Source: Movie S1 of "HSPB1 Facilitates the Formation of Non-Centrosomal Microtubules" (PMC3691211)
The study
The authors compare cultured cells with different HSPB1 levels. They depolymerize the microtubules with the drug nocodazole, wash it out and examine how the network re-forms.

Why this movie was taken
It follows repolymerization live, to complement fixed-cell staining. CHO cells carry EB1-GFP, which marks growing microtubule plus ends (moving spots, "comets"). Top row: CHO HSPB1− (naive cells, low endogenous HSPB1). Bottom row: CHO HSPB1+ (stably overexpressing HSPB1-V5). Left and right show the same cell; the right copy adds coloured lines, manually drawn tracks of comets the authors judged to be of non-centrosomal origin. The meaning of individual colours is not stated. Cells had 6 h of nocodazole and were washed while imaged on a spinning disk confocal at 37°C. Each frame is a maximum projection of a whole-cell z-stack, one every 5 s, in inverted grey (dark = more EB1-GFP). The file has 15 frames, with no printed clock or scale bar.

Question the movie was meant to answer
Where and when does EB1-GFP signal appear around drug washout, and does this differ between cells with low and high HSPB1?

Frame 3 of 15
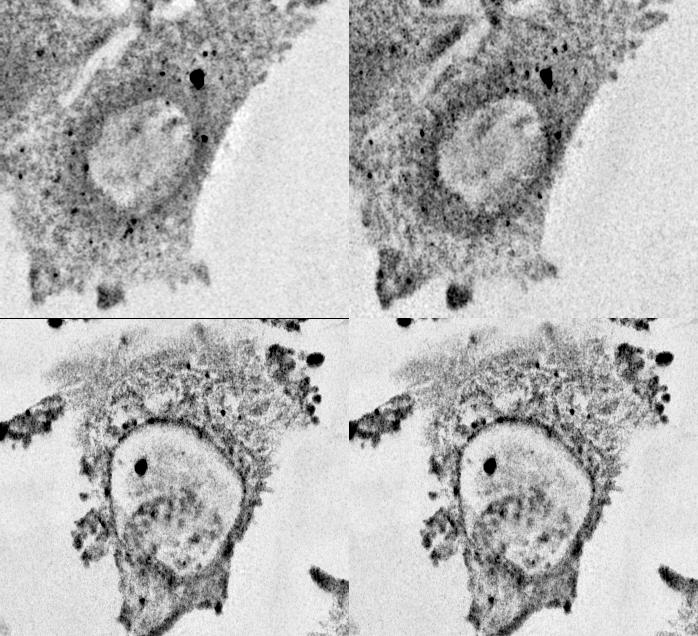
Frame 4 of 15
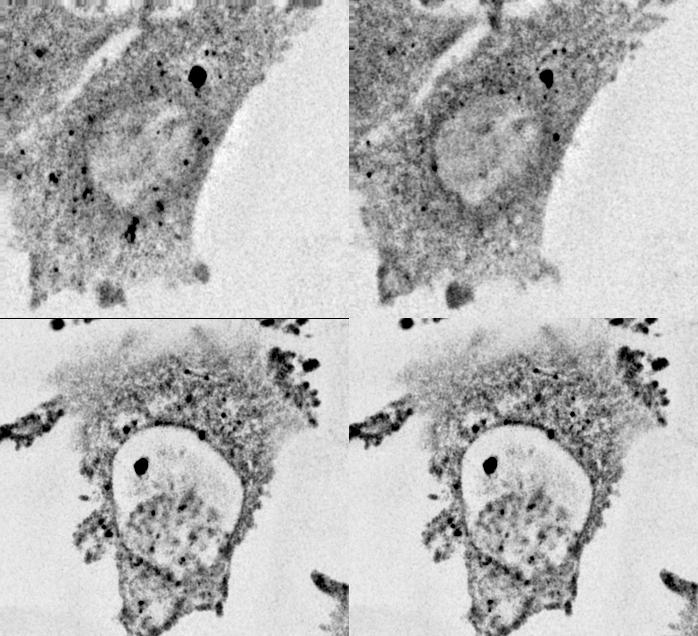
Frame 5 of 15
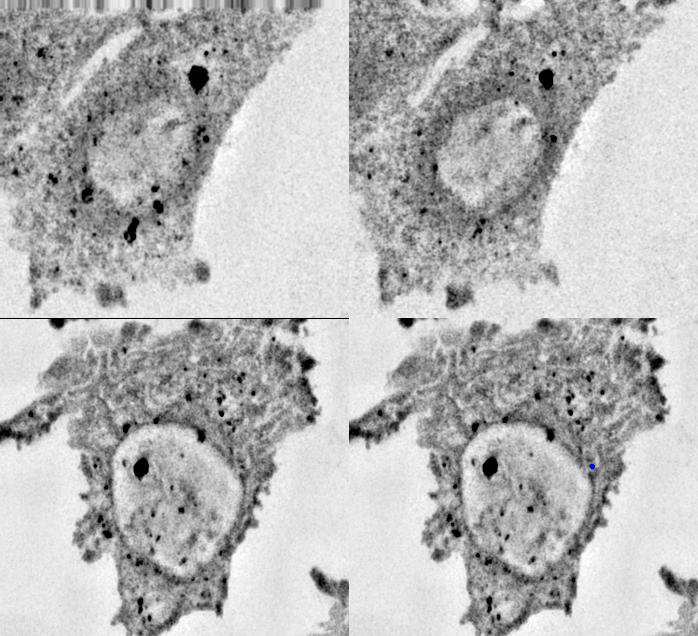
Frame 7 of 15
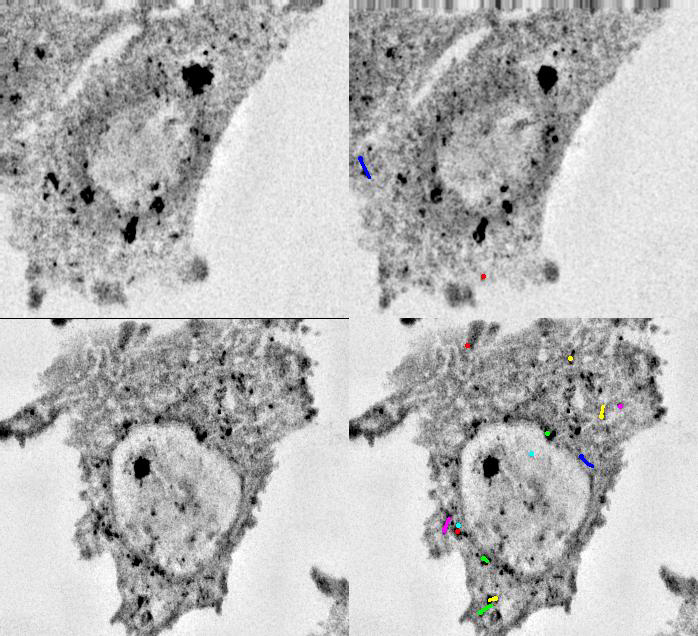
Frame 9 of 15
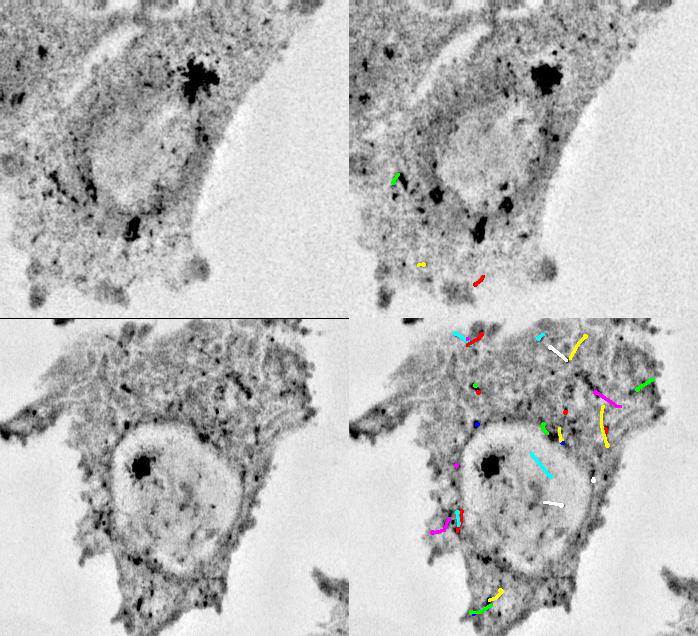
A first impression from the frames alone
The two cells may differ in how seeding is partitioned: a few large clusters at low HSPB1, many small dispersed sites at high HSPB1. Seen: the HSPB1− cell concentrates non-centrosomal EB1 in about three or four large clusters, which later break into many streaks and dots. The HSPB1+ cell shows many smaller foci, mostly giving one or two marked comets each. Only a few of the puncta leaving the HSPB1− clusters carry tracks, so track number partly measures how separable comets are. Inference: HSPB1 could disperse seeds, nucleators or Golgi-like membranes without changing total non-centrosomal growth. A cell-to-cell difference in Golgi layout would look the same.

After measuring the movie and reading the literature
Few big versus many small microtubule start sites
After washout of a microtubule-dissolving drug, the one low-HSPB1 cell filmed shows about four large clusters of growing-end signal outside its centrosome and the one high-HSPB1 cell shows many smaller spots, but with one cell of each kind nothing can be said about whether HSPB1 is the cause.

The key test, many cells per line with a Golgi or nucleator marker, cannot be run here. The movie holds one main cell of each kind, and neither other movie shows a washout. So what follows describes two cells.

When nocodazole is removed, microtubules regrow from the centrosome and from other sites, many on fragmented Golgi membranes. The first reader saw a few large EB1 clusters outside the centrosome in the low-HSPB1 cell, and many small ones in the high-HSPB1 cell.

That much is visible. Four clusters appear around the HSPB1− nucleus at frames 4-5 and peak by frames 6-9. From 5 to 25 s after onset, the four largest objects hold 58% of thresholded signal there and 37% in HSPB1+; effective site number is 9 against 18.5. This survives baseline subtraction, nucleus masking and removal of the largest cluster, but ranges overlap at the strictest threshold.

Other measurements go against the wider reading. Spread of signal from a fading cluster is measured for only one of four. Tracked comets per tracked site are equal, 1.3 and 1.35, although site assignment is weak. Pooled over frames, sites number 63 and 75. The typical object is equally bright in both cells, and spacing is similar. Only 6 of 12 coloured HSPB1− tracks start near the clusters. Total signal is not clearly different, but grey levels may not be comparable. Tracks differ 12 to 28; a separability bias is plausible from the tracking rule, not demonstrated. In the top row the tracked copy lags the plain copy by two frames and the plain copy ends with a repeated frame, so panels should not be compared by frame number.

Cause is untested. Golgi layout differing between individual cells is the simplest account: the authors link the bursts to Golgi-overlapping spots, hot spots in a Golgi stack are known, and stack number and size can vary under nocodazole. In fixed CHO fields, some high-HSPB1 cells have several large asters. A true rise in sites remains a serious rival: counted HeLa cells show about 30 versus 56 de novo microtubules. Redistribution at constant total is least supported, given that rise, equal seeds and similar gamma-tubulin.

The paper already shows these two cells with sites marked and says high HSPB1 gives multiple sites. What remains is a signal-share number from two cells.

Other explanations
1. HSPB1 truly increases productive non-centrosomal sites (authors' view), about 30% for this pair. For: counted HeLa cells, de novo non-centrosomal microtubules about 30 (n = 58, HSPB1−) vs about 56 (n = 49, HSPB1+), bar heights read by me; S135F similar, n = 41; in vitro more and shorter microtubules; equal tracked comets per site with about twice the tracked sites (9 vs 20) here. Against in this movie: total signal not clearly higher in HSPB1+, weak because of scaling.
2. HSPB1 disperses nucleators or Golgi at constant total (first reader), about 5%. For: effective site number doubles at similar total signal. Against: counted HeLa microtubules rise rather than stay constant; gamma-tubulin layout reported unchanged and its level similar; surviving acetylated seeds equal, n = 105 and 110 HeLa cells; equal tracked comets per site. No Golgi comparison between lines in the paper.
3. Display, focus or segmentation effect, about 10%. For: mismatched clocks, repeated frames, differing background and nuclear rim, convergence at threshold 80 and with pooled frames. Against: survives most checks and is visible by eye.
Track counting: the Methods keep only comets of unambiguous origin followed over three frames, which could penalise crowded clusters; bias here is plausible, not demonstrated.

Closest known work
Nearest: PMC3691211 (source; opened). Same two cells, same sites marked, more sites at high HSPB1. Left over: only my share-of-signal numbers, n = 1 per line.
PMC4639703 (opened at passages): review; washout imaging shows nucleation hot spots within a Golgi stack (citing Efimov 2007), so clustered bursts are expected; nothing on HSPB1.
PMC9782006 (opened at passages): Golgi-associated microtubules after washout differ about threefold between Vero and BS-C-1 (25 cells each) with equal centrosome activity; lines, not HSPB1, and no cluster size.
PMC3605407 (opened at passages): giantin loss makes nocodazole Golgi stacks about 60% smaller and more numerous; no microtubule regrowth.
PMC9307276 (opened at passages): in centriole-less AKAP450/CAMSAP2 knockout cells, small pericentriolar clusters carry nascent microtubules 30 s after washout, off the Golgi; another possible identity for clusters.
PMC4074188 (search listing only): Cep192 loss shifts nucleation to other sites.

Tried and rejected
First segmentation let the largest object stand for the centrosome, which switched to the lowest cluster from frame 7; replaced by a fixed mask. A 5-sd threshold found only 0-5 to 6 objects in HSPB1+ because its background is rougher; not used. Nearest-neighbour index the same in both cells. Raw peak counts contaminated by pre-onset spots. The neighbouring HSPB1− cell gave too few bright pixels to serve as a replicate. Comets per tracked site did not differ. S3 could not be measured because figure files were not in the sandbox. A search for HSP27 effects on Golgi layout found nothing relevant. The earlier statement that 8 of 12 tracks start near clusters was withdrawn (6 of 12).

